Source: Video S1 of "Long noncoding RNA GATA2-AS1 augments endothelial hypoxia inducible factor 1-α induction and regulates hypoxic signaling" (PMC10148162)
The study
The authors deplete GATA2-AS1 with siRNA in primary human umbilical vein endothelial cells (HUVECs) and test what this RNA does in normoxia and hypoxia, including in cell migration and angiogenesis assays.

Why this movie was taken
It is a normoxia (21% O2) time lapse from the spheroid assay used to study angiogenesis. HUVECs (about 750 per spheroid) were formed into spheroids in hanging drops, then embedded in type I collagen with methylcellulose and VEGFA (100 ng/ml). The supplement gives Videos S1 and S2 the same legend, so whether these cells received control or GATA2-AS1 siRNA is not known. Single greyscale panel, apparently transmitted light; no fluorescent marker is mentioned. The methods give a 20× objective at 37 °C. The stated duration is 24 h; no clock is printed and the frame interval is not given. Scale bar 100 µm.

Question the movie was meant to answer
How do the shape and outline of endothelial spheroids in the gel behave over about a day in normoxia?

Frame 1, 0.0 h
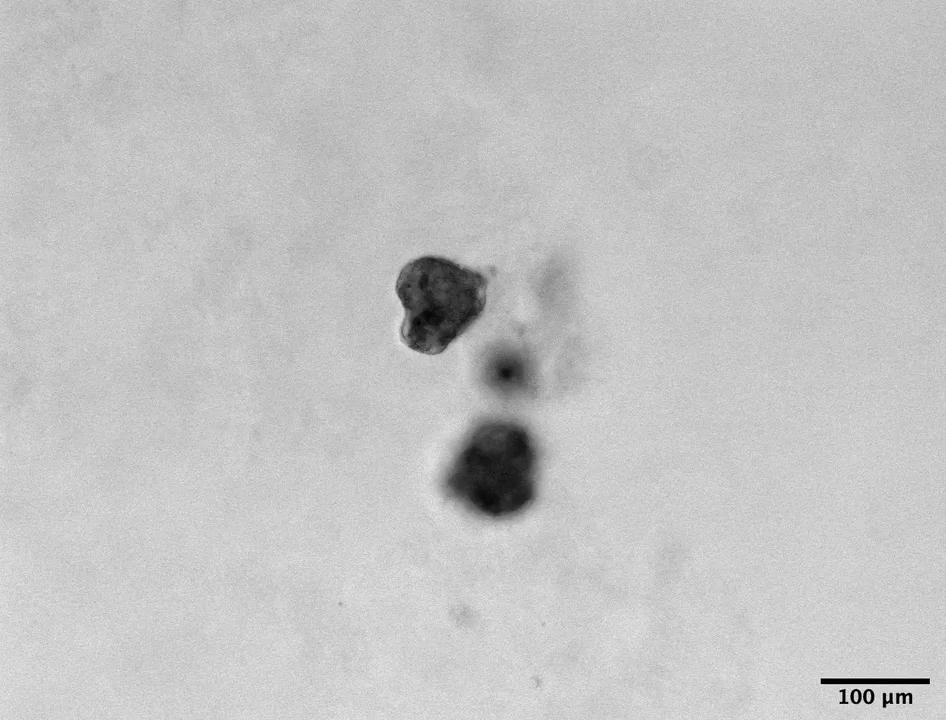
Two compact aggregates of endothelial cells sit in the collagen with no sprouts yet, so the system is at or near its quiescent starting point. In each, HUVECs hold together through VE-cadherin-based junctions, and contractile actomyosin generally keeps the surface taut. The aggregate in focus has a smooth, sharply bounded edge, with lobes and a notch on one flank, which probably reflects incomplete rounding or the merging of smaller clumps. Only a tiny speck lies off one corner, and it could be debris or a loose cell. The neighbour lies at another depth, so its blurred edge cannot rule out fine protrusions. Both are about 80–90 µm across, rather small for 750 HUVECs, so they may hold fewer cells or be tightly compacted. The small body between them, out of focus, cannot be identified. A larger, much fainter patch lies beside both aggregates, about 100 µm from the upper one's centre; it may be a looser group of cells at yet another depth, so the cells present may not all be in the two aggregates.

In this assay, VEGFA acting through VEGFR2 normally induces some surface cells to become tip cells, which extend filopodia, grip collagen through integrins and degrade it with membrane-bound proteases such as MT1-MMP. Stalk cells follow, held in that role by Dll4–Notch signalling. The movie tests whether these cells invade or stay cohesive over a day in normoxia; whether GATA2-AS1 was depleted here is unknown.

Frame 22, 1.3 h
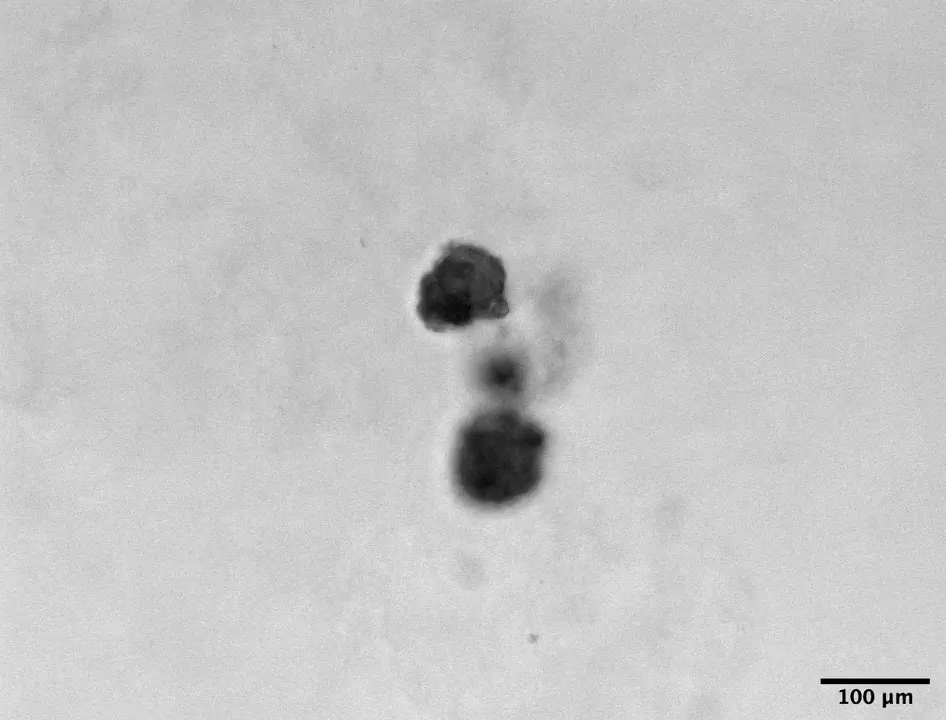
The endothelial cells are remodelling their aggregates, making them rounder, but have not begun to sprout. In the upper aggregate the flank notch largely fills in by 0.2 h, well before any proliferation could fill it. The neighbour loses its pointed flank more gradually and becomes blunter. Actomyosin tension and increasing cell–cell contact probably drive both changes, although rotation of the aggregates could hide a notch or point.

The upper aggregate's smooth edge has become bumpy, and by 1.3 h a small rounded knob stands at its corner. This could be surface cells protruding or blebbing as they meet collagen, or a loosely attached cell; it lacks the slender form of an invading tip cell.

The cells have probably started to pull on the collagen already. A speck in the gel below comes roughly 30 µm closer to the lower aggregate, and faint texture farther out moves inward from several sides by about 7 µm on average. Settling would not readily draw the gel in from all around, although general shrinkage of the gel could contribute. In other work, glioblastoma spheroids contract collagen before any cell migrates out (PMC11069407). The two aggregates stay about as far apart as before, and VEGFA-driven invasion is not yet evident.

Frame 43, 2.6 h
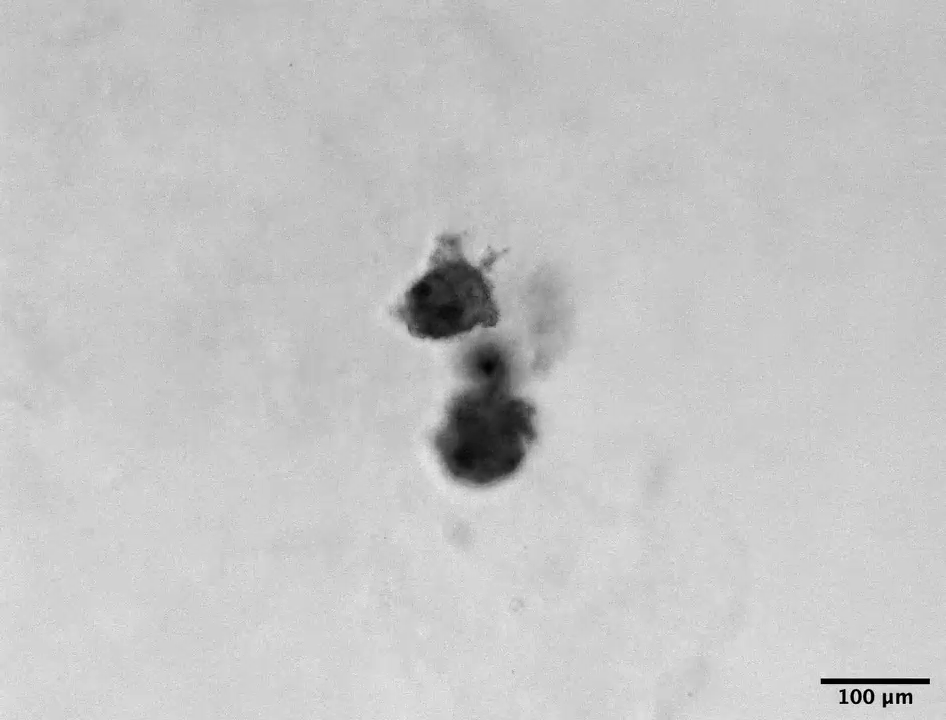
The endothelial cells have started to invade: the upper aggregate puts out its first sprout-like protrusions into the collagen. A pale, rounded bulge and a small spike appear on its far side by 1.7 h. They then lengthen into a broad, ragged-ended process and a thinner one that forks by 2.6 h, each roughly 25–30 µm long. A third, shorter point forms on the opposite flank from about 2.2 h. Growth within an hour suggests surface cells extending by actin polymerisation and integrin adhesion, probably promoted by VEGFA, rather than division. Whether these are true tip cells, with stalk cells behind, is not yet clear. The earlier corner knob stays short, so it has not become a sprout.

The lower aggregate's edge roughens with small points, though changing focus contributes. The aggregates move about 30 µm closer together, while specks below also shift toward them. Uniform drift cannot explain this convergence, which strengthens the case for cells pulling on the collagen, although gel settling remains possible.

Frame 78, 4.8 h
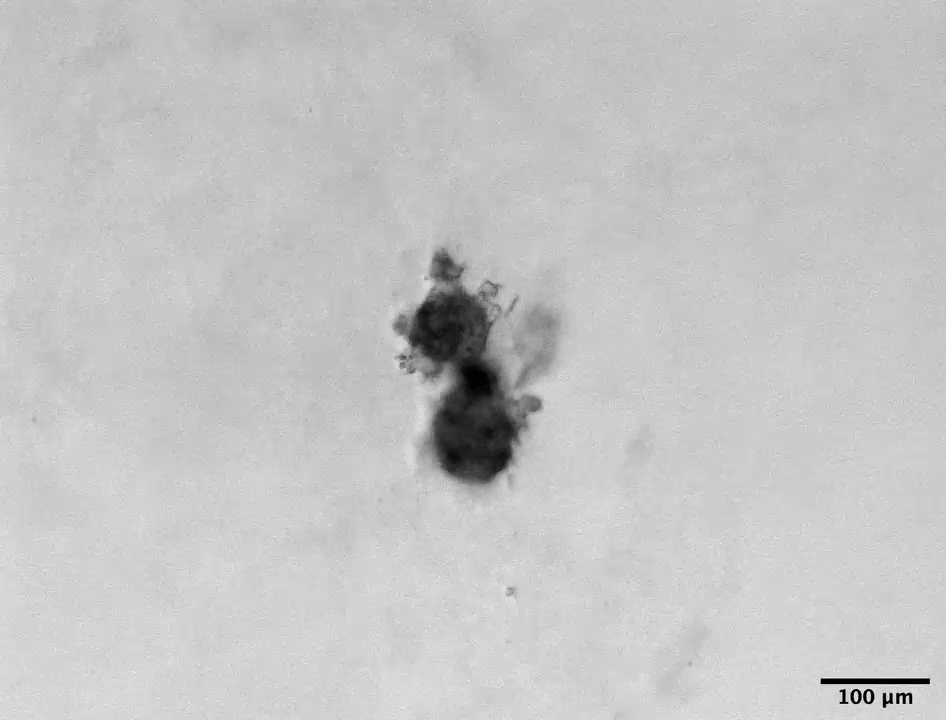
The endothelial cells are still extending processes, while the aggregates draw together and their cores become smaller and rounder. On the upper aggregate's far side, the pale process becomes a dark, spiky head on a pale neck, reaching about 35–40 µm from the core. A cell body has probably moved into it, as in a leading tip cell, though part of the added length comes from the core receding. The flank point instead rounds into a knob, and beaded tufts appear below it. The lower aggregate sends out a stalked, round-headed protrusion from about 3.4 h. These shapes could be short-lived sprouts, blebbing or dying cells; without a death marker they cannot be told apart.

The aggregates' centres come roughly 30 µm closer, and the intervening body now overlaps both. Gel specks above move down while those below move up, which supports actomyosin pulling on collagen through integrins more than settling. Contact looks likely, but fusion is unproven because depths differ.

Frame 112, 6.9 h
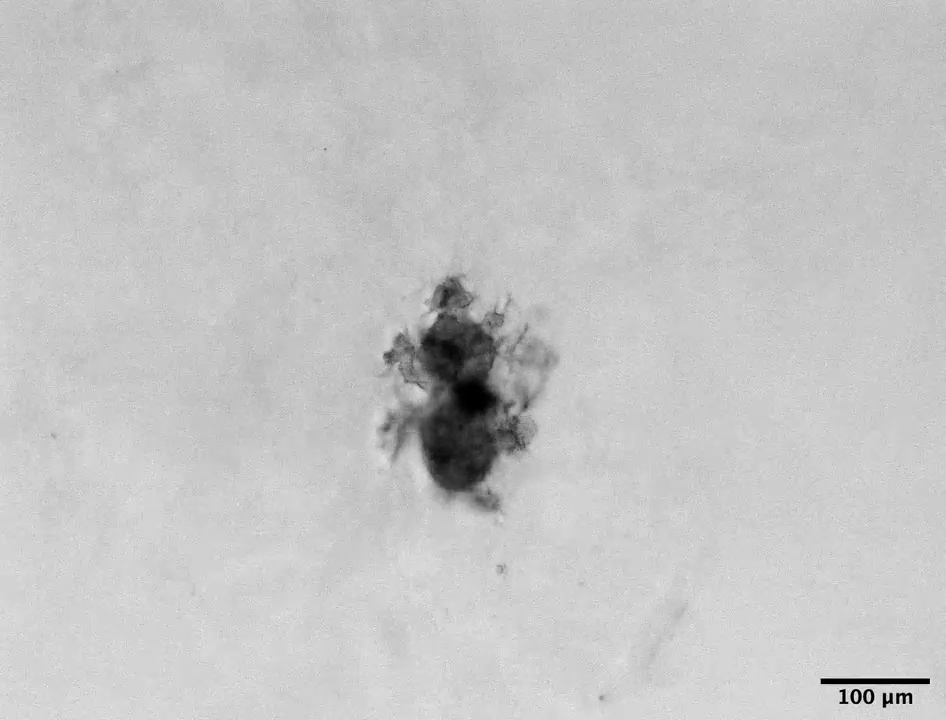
The endothelial cells now invade from several sides of the lower aggregate, while both cores keep drawing together. A hazy lobe emerges at its base by 5.9 h and darkens into a pointed process. A second broadens on the flank from about 6.2 h and becomes ragged and branched by 6.9 h; each is roughly 30–40 µm long. The cores stay compact, so surface cells are probably moving outward rather than the whole aggregate loosening.

Protrusion is unstable. The upper aggregate's flank knob breaks into beads around 5.5 h, then appears as a linked, spiky process. The lower aggregate's round head becomes a clear, bleb-like sphere before turning granular, so blebbing or death remains possible there. The upper leading head keeps its fine spikes but gains little distance from its core, perhaps because it is anchored without net advance.

The core centres come about 15 µm closer, and specks on several sides move inward, which strengthens the case for cell-driven collagen contraction. Fusion remains unproven.

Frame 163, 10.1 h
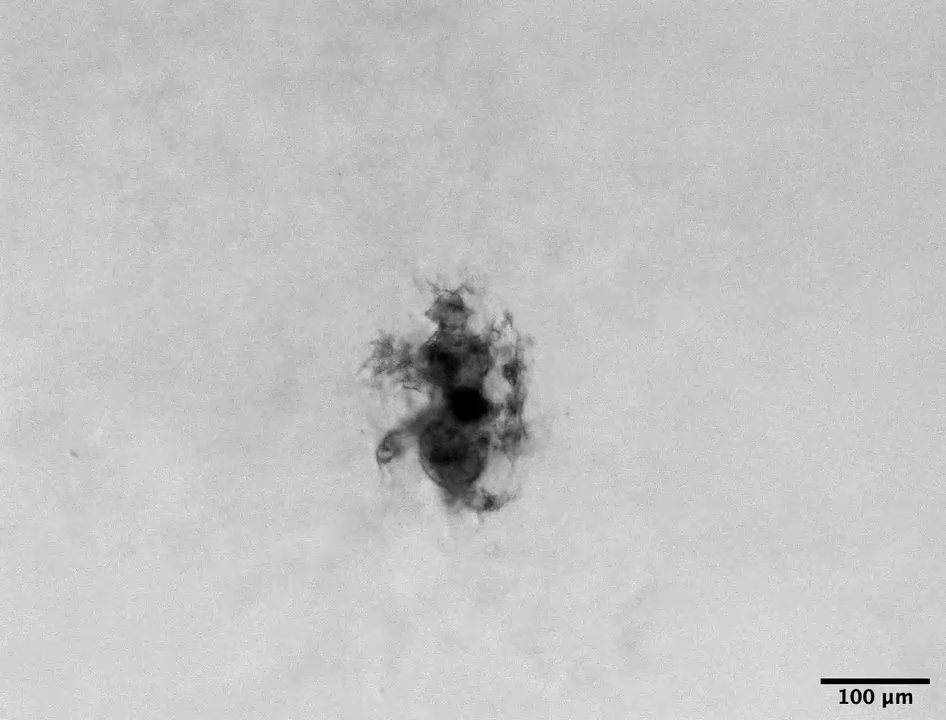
The endothelial cluster now brings a separate, looser body against its side, so that its processes look like an irregular network around the cores rather than long radial sprouts. The strand that appears beside both cores by about 8.2 h was not newly sent out from them. It condenses from the faint patch that has lain beside the upper aggregate since the start; that patch moves along with the cores, comes about 35 µm closer to the upper one, and sharpens first into a pale, rounded shape and then into dark, beaded bodies. These are probably cells from another depth, drawn in as the collagen contracts, and part of their sudden clarity is a change of focus. The strand reaches down to the lower aggregate's ragged branch by 9 h, but whether the cells join there through filopodia and VE-cadherin, or only overlap in depth, cannot be told, and no lumen is visible.

On the opposite side, the hazy lobe becomes a stalked, oval-headed process by 7.5 h, and the upper tuft fans outward with finer branches. The leading head gains spikes and a broader neck but no distance. Persistent, branching processes make widespread death less likely, though not excluded. The upper core shrinks slightly and its edge roughens, probably as it supplies cells.

The cores approach only slightly, yet the surrounding gel moves about 20 µm inward, consistent with continued collagen contraction through integrin-anchored processes.

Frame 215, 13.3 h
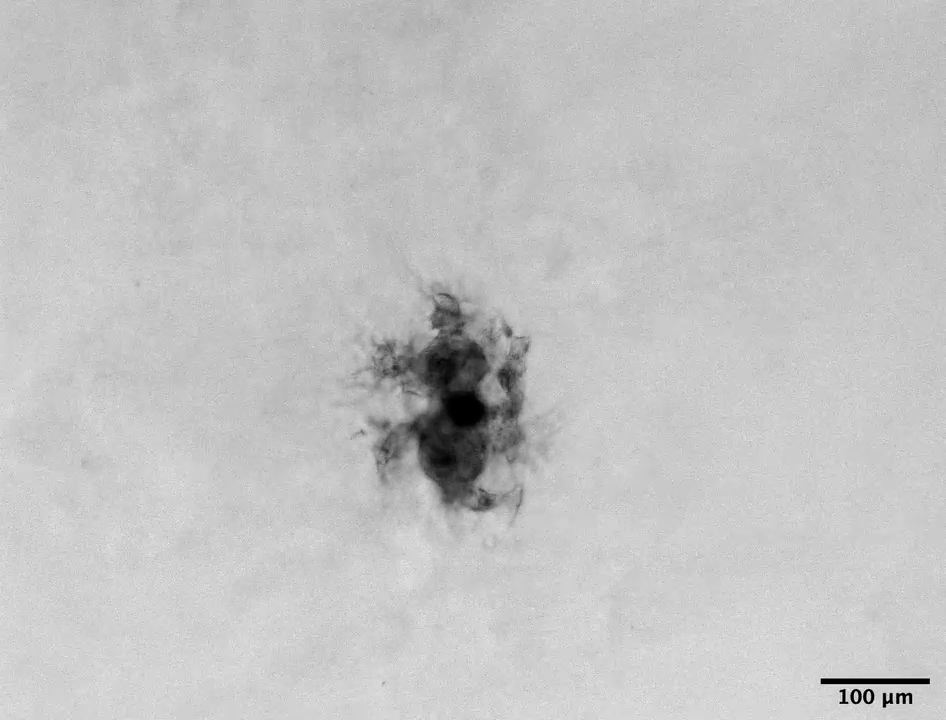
The endothelial cells are now remodelling the processes they already have, exploring the gel with fine extensions while their cell bodies advance little. From about 11.2 h, faint hair-like lines spread roughly 30–40 µm outward beside the strand, and similar ones later radiate from the upper tuft. They could be filopodia, or collagen fibres aligned by traction; transmitted light cannot separate them. The process at the lower aggregate's base grows a forked, upturned tip, while the oval-headed one opposite opens into a branched shape. The strand persists for hours, which favours a stable multicellular structure, but no lumen is visible.

A clear sphere appears at the upper tuft by 11.7 h and is gone by 12.8 h, probably a transient bleb, while neighbouring branches survive.

The leading head narrows without advancing, and both cores look rounder but hardly approach. Gel specks move inward only about 5–12 µm, so contraction has probably slowed as cell pull and the stiffness of the compacted collagen near balance.

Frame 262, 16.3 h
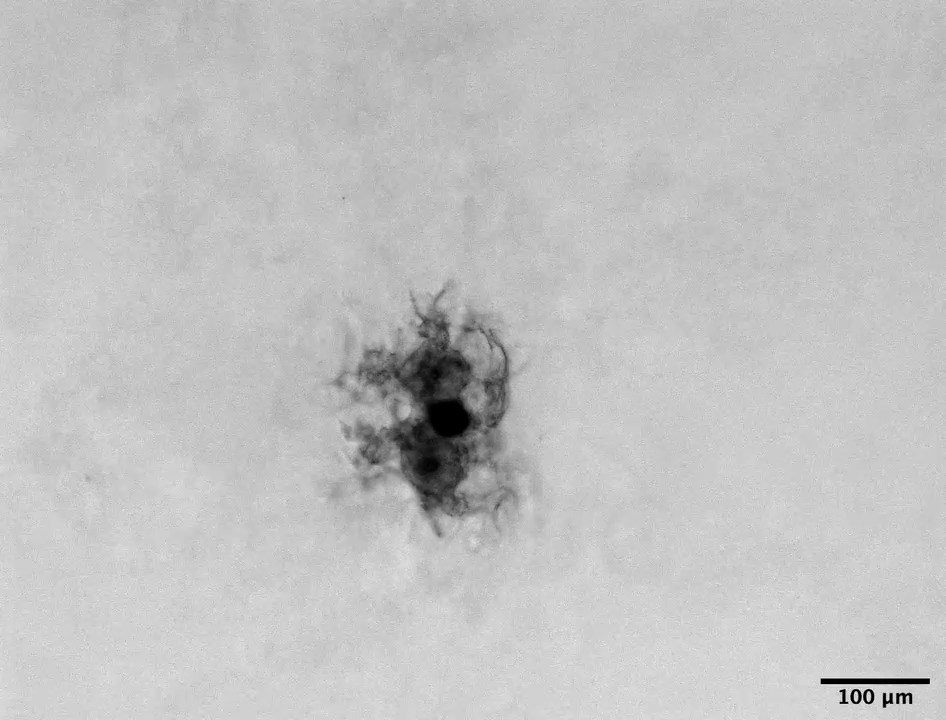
The endothelial cells are putting out fresh, slender processes again while their cores stay nearly the same distance apart, so invasion resumes on a small scale after the lull, together with a stronger pull on the gel. The upper leading head sends out a pair of thin, antler-like branches from about 14.8 h, reaching roughly 25–30 µm by 16.3 h, which suggests an anchored tip cell rebuilding actin-based protrusions. Over the same period, a new pointed process grows from the base of the lower aggregate.

The strand beside the cores thins from beaded bodies into a smoother, arched cord, probably as its cells elongate under tension. Its lower end now blurs away from the branch it seemed to join, so the link noted earlier may have been temporary or an overlap in depth. The hair-like lines there also fade, favouring filopodia over aligned collagen, although refocusing could do the same.

The surrounding gel moves inward by about 15 µm over these three hours, nearly twice as much as in the interval before. After 15.3 h the convergence is uneven: gel on the tufted side and the cluster come about 10 µm closer together, while gel on the strand side keeps pace with the cluster. This fits new processes on the tufted side pulling harder, although the field also shifts back and forth as a whole, so the cluster's own sideways displacement cannot be taken as migration.

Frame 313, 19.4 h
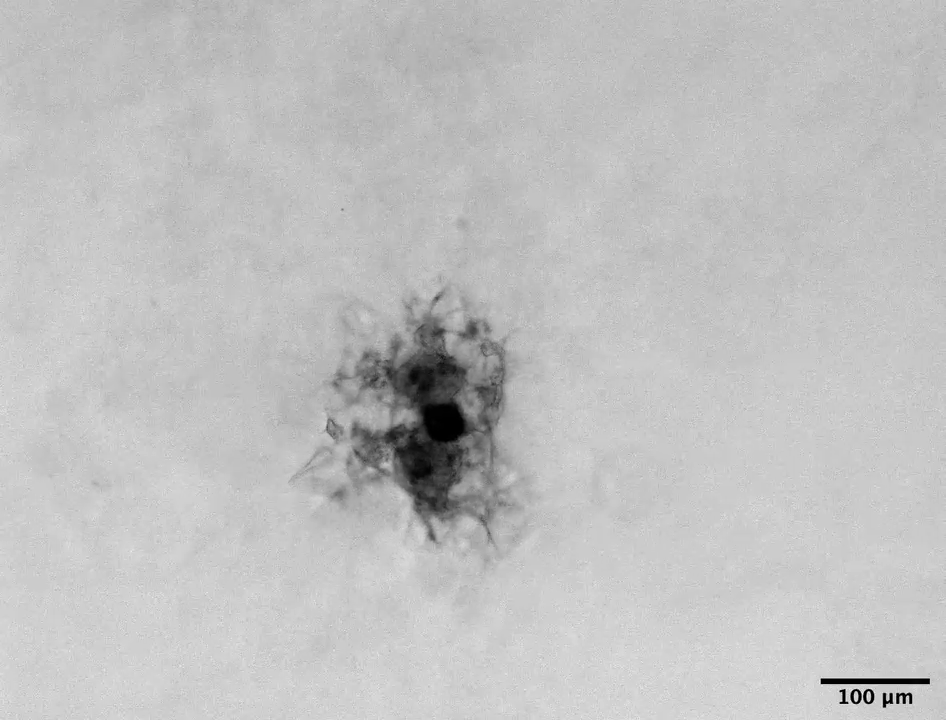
The endothelial cells are now reaching farther into the gel as thin, spread cells, most clearly on the lower aggregate's tufted flank. A pale, spindle-shaped process appears there by 17.8 h and sharpens by 19.4 h, its tip about 100 µm from the core's edge. It then gains little distance, so it probably extended quickly and anchored, though its sudden arrival could partly be a cell moving into focus. A small angular cell body nearby becomes distinct by 19.4 h; whether it has detached is unclear.

At the lower aggregate's base, a second leg lengthens downward by 17.3 h and persists, while one of the upper head's antlers shortens, so extension and retraction continue together. From about 18.4 h the side strand sends a straight thread toward the lower branches, perhaps restoring a link. A small ring at its upper end could be a loop of cells or a vacuole, but is not evidence of a lumen.

Gel specks above and beside the cluster move inward about 10 µm, so traction on the collagen probably persists, though slowly.

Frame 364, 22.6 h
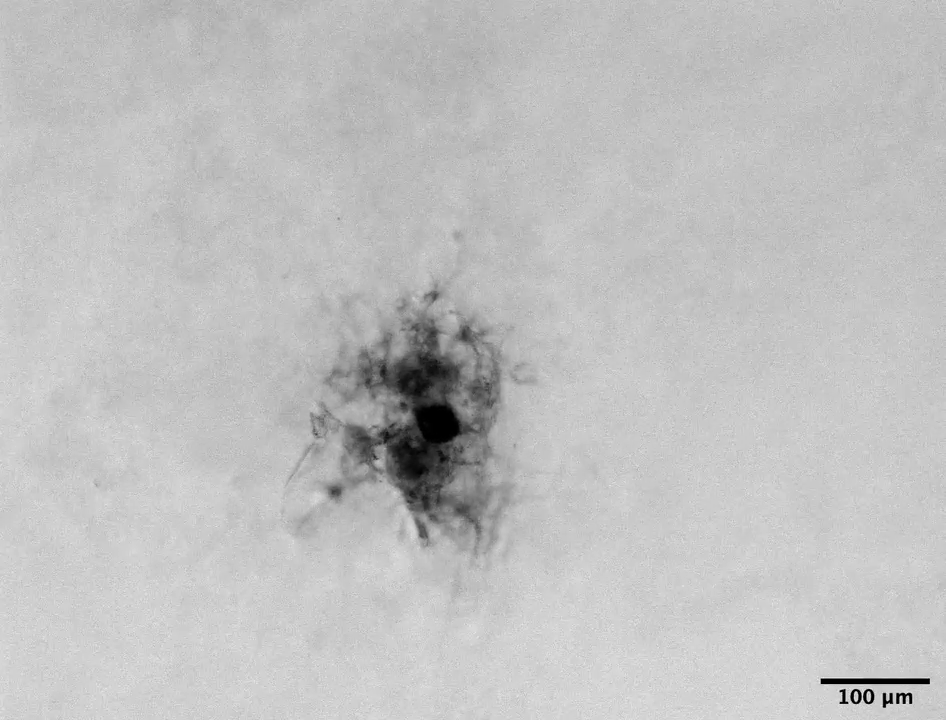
The endothelial cells are still extending their longest processes on the lower aggregate's tufted flank, mostly as thin, spread extensions. The slender process that seemed anchored resumes lengthening late, most clearly after 21.6 h, and becomes an arched thread roughly 80–90 µm long. Beside it, a dark node sharpens and a pale, broad lobe appears ahead of it from 20.5 h. This could be a cell body following a flattened leading edge, although refocusing may contribute.

The small angular cell becomes spikier, and a fine link now seems to join it to the flank. That argues against detachment and suggests invasion while neighbours remain attached.

On the opposite side, the strand puts out a stalked, pale loop from about 20.5–21.1 h that persists. It could be a spread cell tip or a vacuole; it is not evidence of a lumen. The upper head's antlers shorten, so growth remains local.

The cores barely approach each other, but two specks above move about 10 µm toward the cluster, consistent with continuing slow traction on the collagen.

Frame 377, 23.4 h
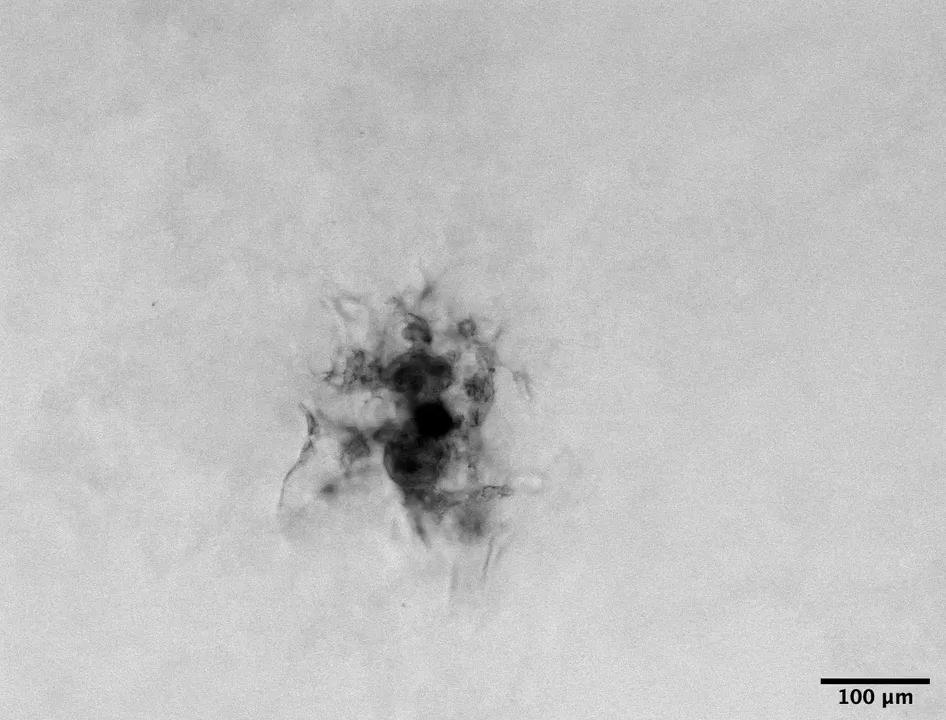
The endothelial cells probably changed little over this last interval: the processes and cores hold nearly the same form to 23.2 h, apart from a small shift that gel specks share. The abrupt difference at 23.4 h is mostly a new focal depth, because specks vanish and others appear in a single step, so it should not be read as growth or collapse.

The new depth shows how the cells are arranged. Both cores still have smooth, rounded lobes, so many cells remain cohesive, probably through VE-cadherin junctions and cortical tension, while others occupy surrounding processes. On the tufted flank, the angular cell and the arched thread line up end to end over roughly 100 µm, with a small pale gap between them. They were already distinct before the focus changed, so this is more likely two elongated cells in line than one extension, although a very thin neck could join them. Beside the strand, the pale loop noted earlier now looks like a small forked process on a thin stalk, making a vacuole less likely.

By the end, the endothelial cells have formed compact cores with irregular, branched processes, but no clear lumen. Fusion remains unproven.

